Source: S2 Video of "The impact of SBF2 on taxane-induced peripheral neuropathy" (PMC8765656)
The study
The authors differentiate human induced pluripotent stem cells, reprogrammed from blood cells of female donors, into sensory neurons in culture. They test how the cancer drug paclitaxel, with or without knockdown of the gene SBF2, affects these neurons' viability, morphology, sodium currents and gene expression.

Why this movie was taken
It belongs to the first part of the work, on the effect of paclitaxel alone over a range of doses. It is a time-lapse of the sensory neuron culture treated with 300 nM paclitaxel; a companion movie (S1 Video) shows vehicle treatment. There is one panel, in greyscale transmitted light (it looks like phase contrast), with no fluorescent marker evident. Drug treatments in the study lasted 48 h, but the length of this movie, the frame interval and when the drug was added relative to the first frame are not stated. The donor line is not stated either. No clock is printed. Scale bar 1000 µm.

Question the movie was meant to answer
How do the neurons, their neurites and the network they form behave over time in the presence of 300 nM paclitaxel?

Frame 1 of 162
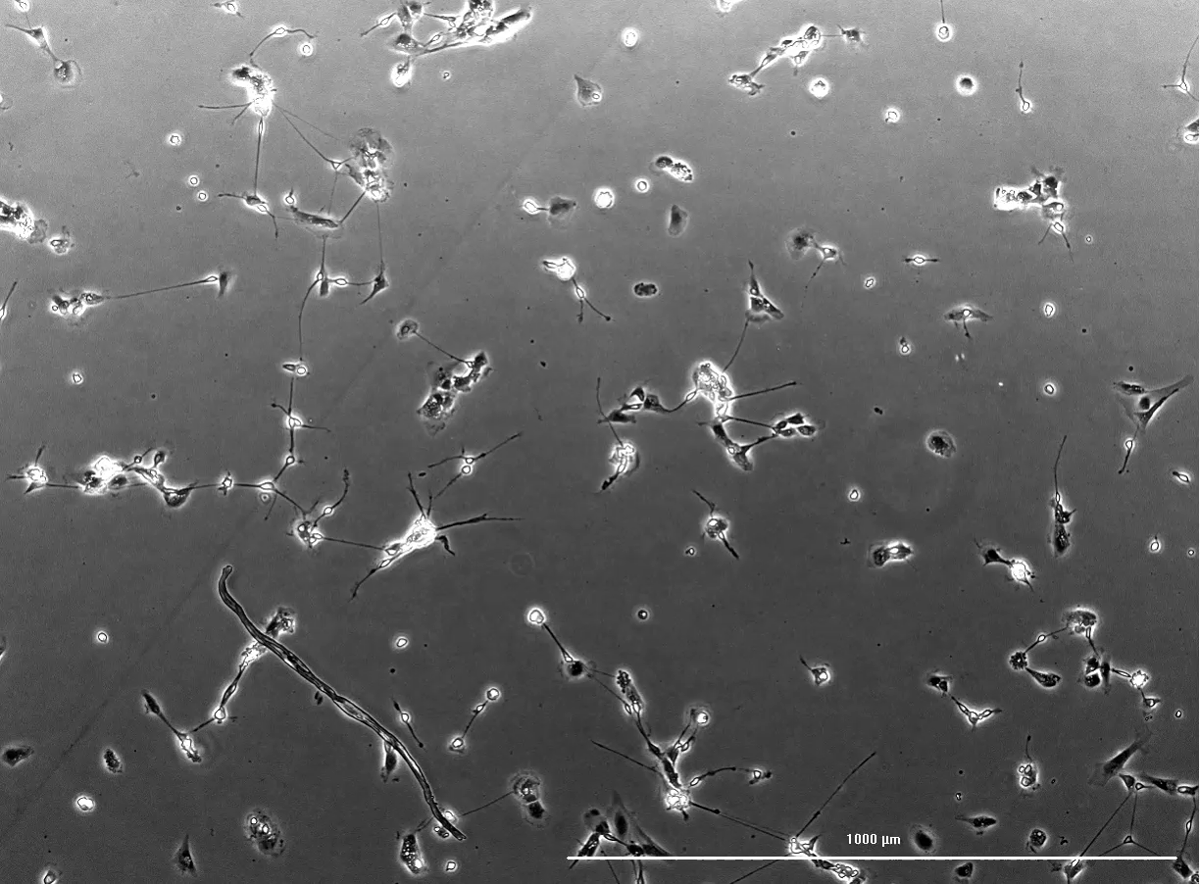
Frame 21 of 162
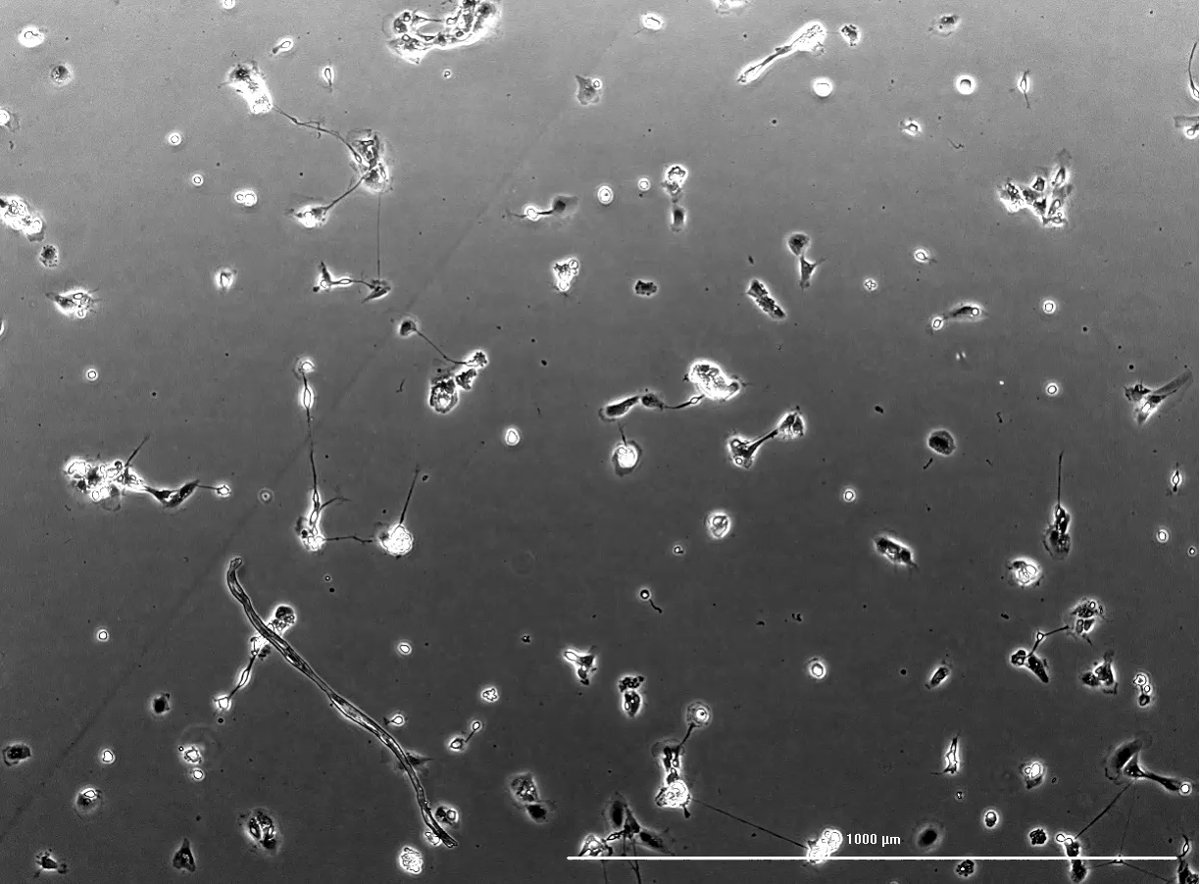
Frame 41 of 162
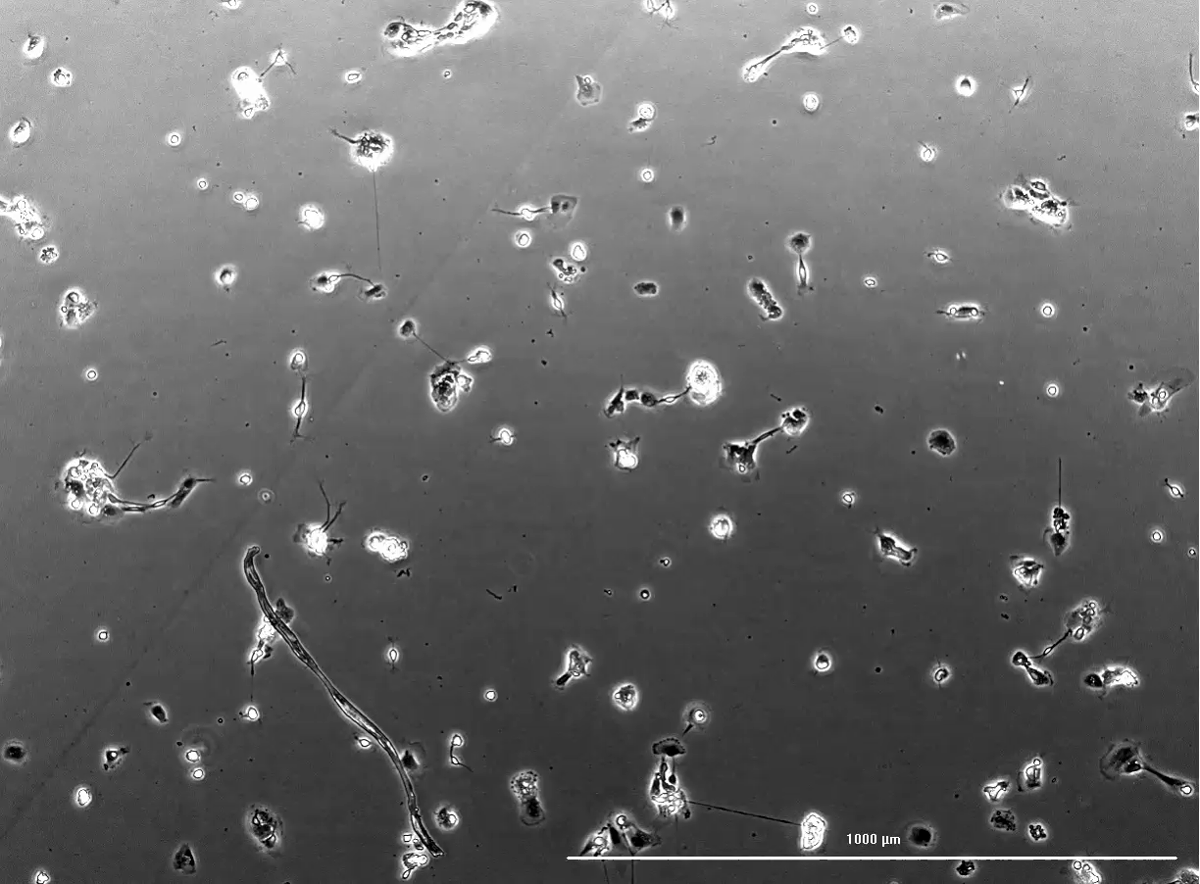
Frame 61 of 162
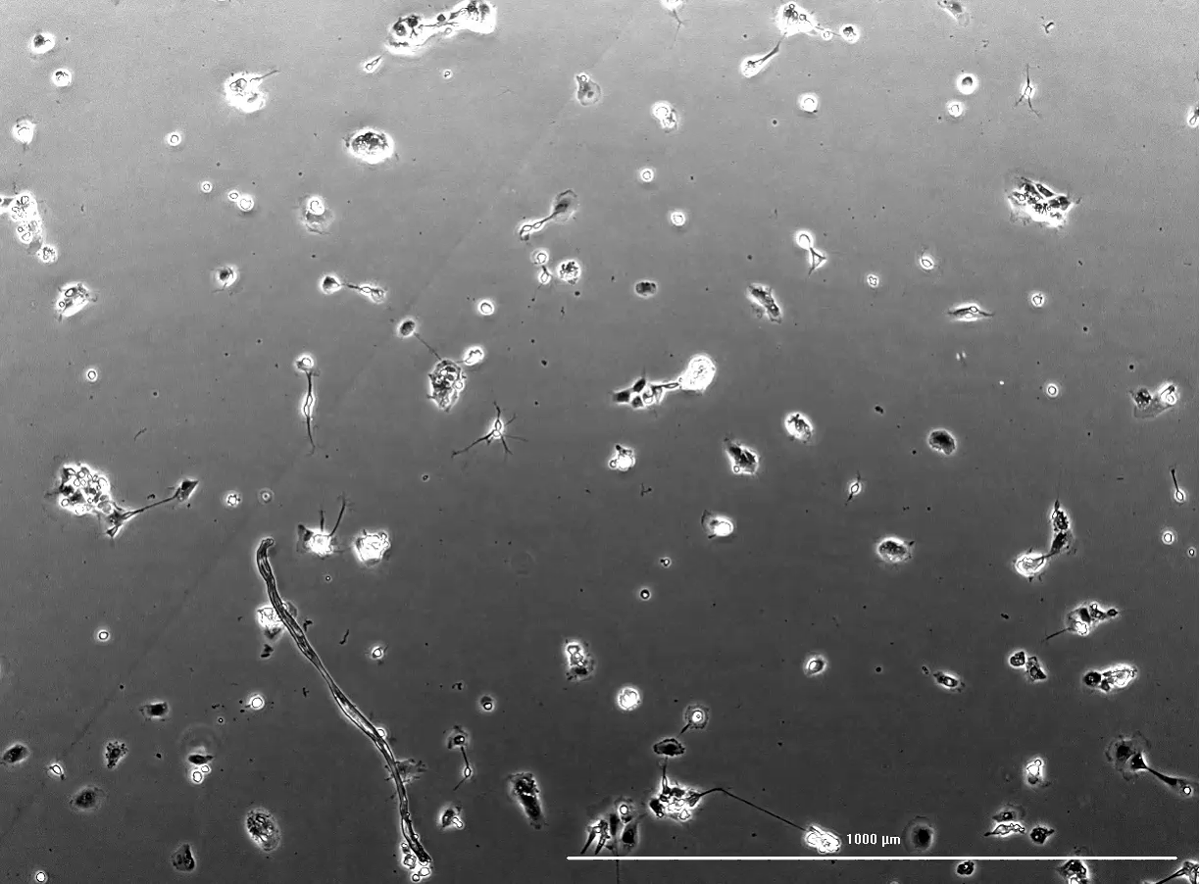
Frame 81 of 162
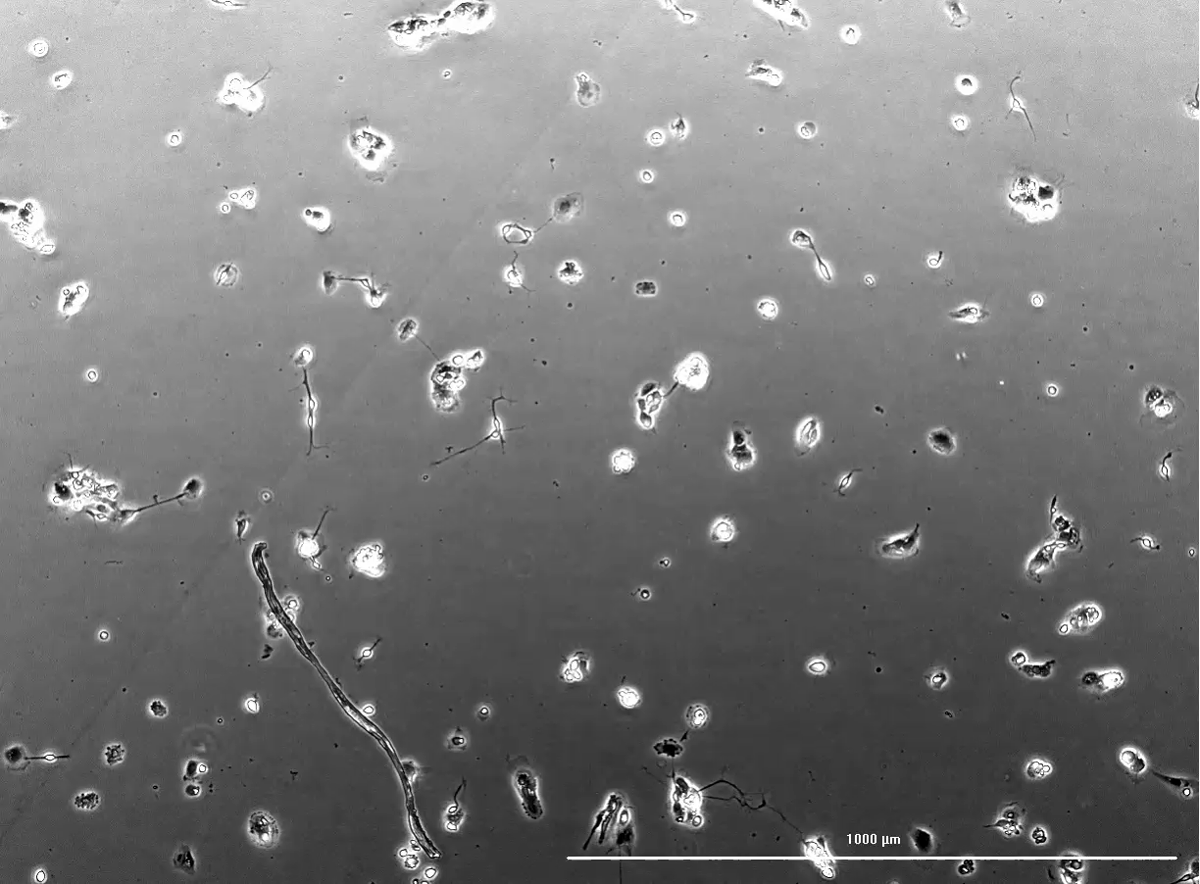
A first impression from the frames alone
Established long links collapse first, then new neurites grow in the continued stated presence of drug. Seen: most long links and radial processes go within the first quarter of the movie, starting in the earliest images. From about frame 42, cells sprout and lengthen processes in the same field. By the earlier notes, vehicle keeps its links. Known: paclitaxel suppresses microtubule turnover, which should also hinder growth cone advance. Inference: old, loaded or cell-to-cell links are selectively vulnerable, or cells adapt after an acute phase. A one-off handling or medium-change shock with partial recovery would give the same time course, and the time of drug addition is unknown.

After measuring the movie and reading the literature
Nerve cells lose links, then partly regrow
In one dish labelled as treated with paclitaxel, human sensory-type neurons lost nearly all their traced long processes within the first quarter of the film and some cells later grew new ones, while the single vehicle dish showed no such collapse.

Several tests that this claim needs cannot be run: there is one treated and one vehicle well, no images before drug, no stated addition time, no medium-change control and no neuronal marker. What follows is therefore a description of one field, with its cause inferred.

The description holds. Of 30 real processes traced in the first frame, 26 were gone by frame 41, 2 clearly remained and 2 were ambiguous; 1 clearly lasted to the end. Links broke or drew in from the first pair of distinct images, and the star clump lost its radial arms by frame 28. Later, of 10 real traces at frame 161, 8 had appeared after frame 41. One cell was followed through both phases: it bore processes at first, rounded up, sprouted at frame 43 and kept a long process at the end. An old clump also grew forked branches.

Total detected length fell from 1291 px to about 195 px at frames 46-71, and recovered to about 403 px. The vehicle field, measured identically, showed no collapse and grew about 1.6-fold. The recovery is small and uneven, dipping again at frame 96; the treated field brightens by almost half, and an earlier detector overstated the rise with halo arcs. Frame repeats and drift do not explain the pattern.

The reader's explanation splits. Partial regrowth after an acute phase fits. Selective vulnerability of old links is not supported: at least four old processes outlast frame 36, and at least three new ones are lost later. Equal vulnerability is not shown either, as age, length and tension cannot be separated.

The likeliest account is acute retraction due to paclitaxel with limited re-initiation. It agrees in direction with the paper's endpoint, where outgrowth at 300 nM is about a third of vehicle without significant loss of viability. A shock confined to this well is the main rival. Some regrowing cells may be immature or non-neuronal.

The paper says only that network density visibly fell; Figs 1 and 3 are endpoints and S1 Fig is gene enrichment. The nearest paper opened reports recovery of mouse sensory neurons in the washout period after 100 nM; PC12 cells likewise recover without drug. What is left as new is the same-field collapse and partial regrowth with no washout mentioned, a modest extension. Replicate wells with timed addition, a medium-change control and a neuronal marker would decide it.

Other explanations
1. A shock confined to this well (medium change, temperature, osmotic step, condensation): about 28%. For: steepest loss at the first images; main alone brightens 47% while vehicle dims about 12%. Against: vehicle shows no matching fall, but one well cannot exclude it. The decisive test, replicate medium-change wells, is unavailable.
2. Imaging or detection artefact producing the whole pattern: about 4%. For: brightening, saturation, false arcs. Against: individual loss and birth visible by eye; negligible drift. It may still distort the size of the recovery.
3. Regrowth by immature or non-neuronal migratory cells: can explain part of the 8 new processes; no marker. Against it as the whole story: 1 followed cell and at least 1 old clump that had processes at f1 grow them again.
4. Ordinary turnover: vehicle processes also come and go without net loss; it may explain births after the trough, not the collapse.
5. Selective loss of old or long links: about 8%; age, length and tension inseparable.

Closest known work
Nearest: PMC13382340 (passages opened): mouse DRG neurons imaged every 20 min for 24 h with 100 nM paclitaxel; says outgrowth recovered in the washout and co-culture period after 100 nM. Same: live imaging and recovery of outgrowth. Different: mouse, recovery after removal, fixed endpoint for that recovery.
PMC9775584 (passages opened): rat DRG, retraction and shortening at 24-72 h with viability loss only at 72 h; discussion speculates that cells retract first and extend later. No tracked regrowth.
PMC5521132 (passages opened): PC12 retraction at 1 µM, recovery in drug-free medium with NGF and herbal formulas.
PMC3575491 (passages opened): paclitaxel at high dose reduces neurite number and length in mouse DRG; inhibition, not collapse and regrowth.
PMC12921266 (passages opened): human iPSC sensory neurons, expression from 2 h of drug to 5 days after removal; no neurite movie in what I read.
PMC8765656 (opened): the source, endpoint fall only.
PMC4331516, PMC12615653: listing only.
Left as new: following the same field, and one cell, through loss and regrowth with no washout mentioned.

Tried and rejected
Detectors: first counted the right image edge; second undercounted real links; third counted halo arcs; the fourth was kept and its f1 and f161 traces were inspected one by one. Drift or a splice as cause rejected. Age-selective loss not supported. No formal hazard comparison: f161 traces are survivors by selection and new losses were noted, not sampled systematically. Absolute time not assigned: 65 images over 48 h would be about 45 min each, but the paper does not say so.

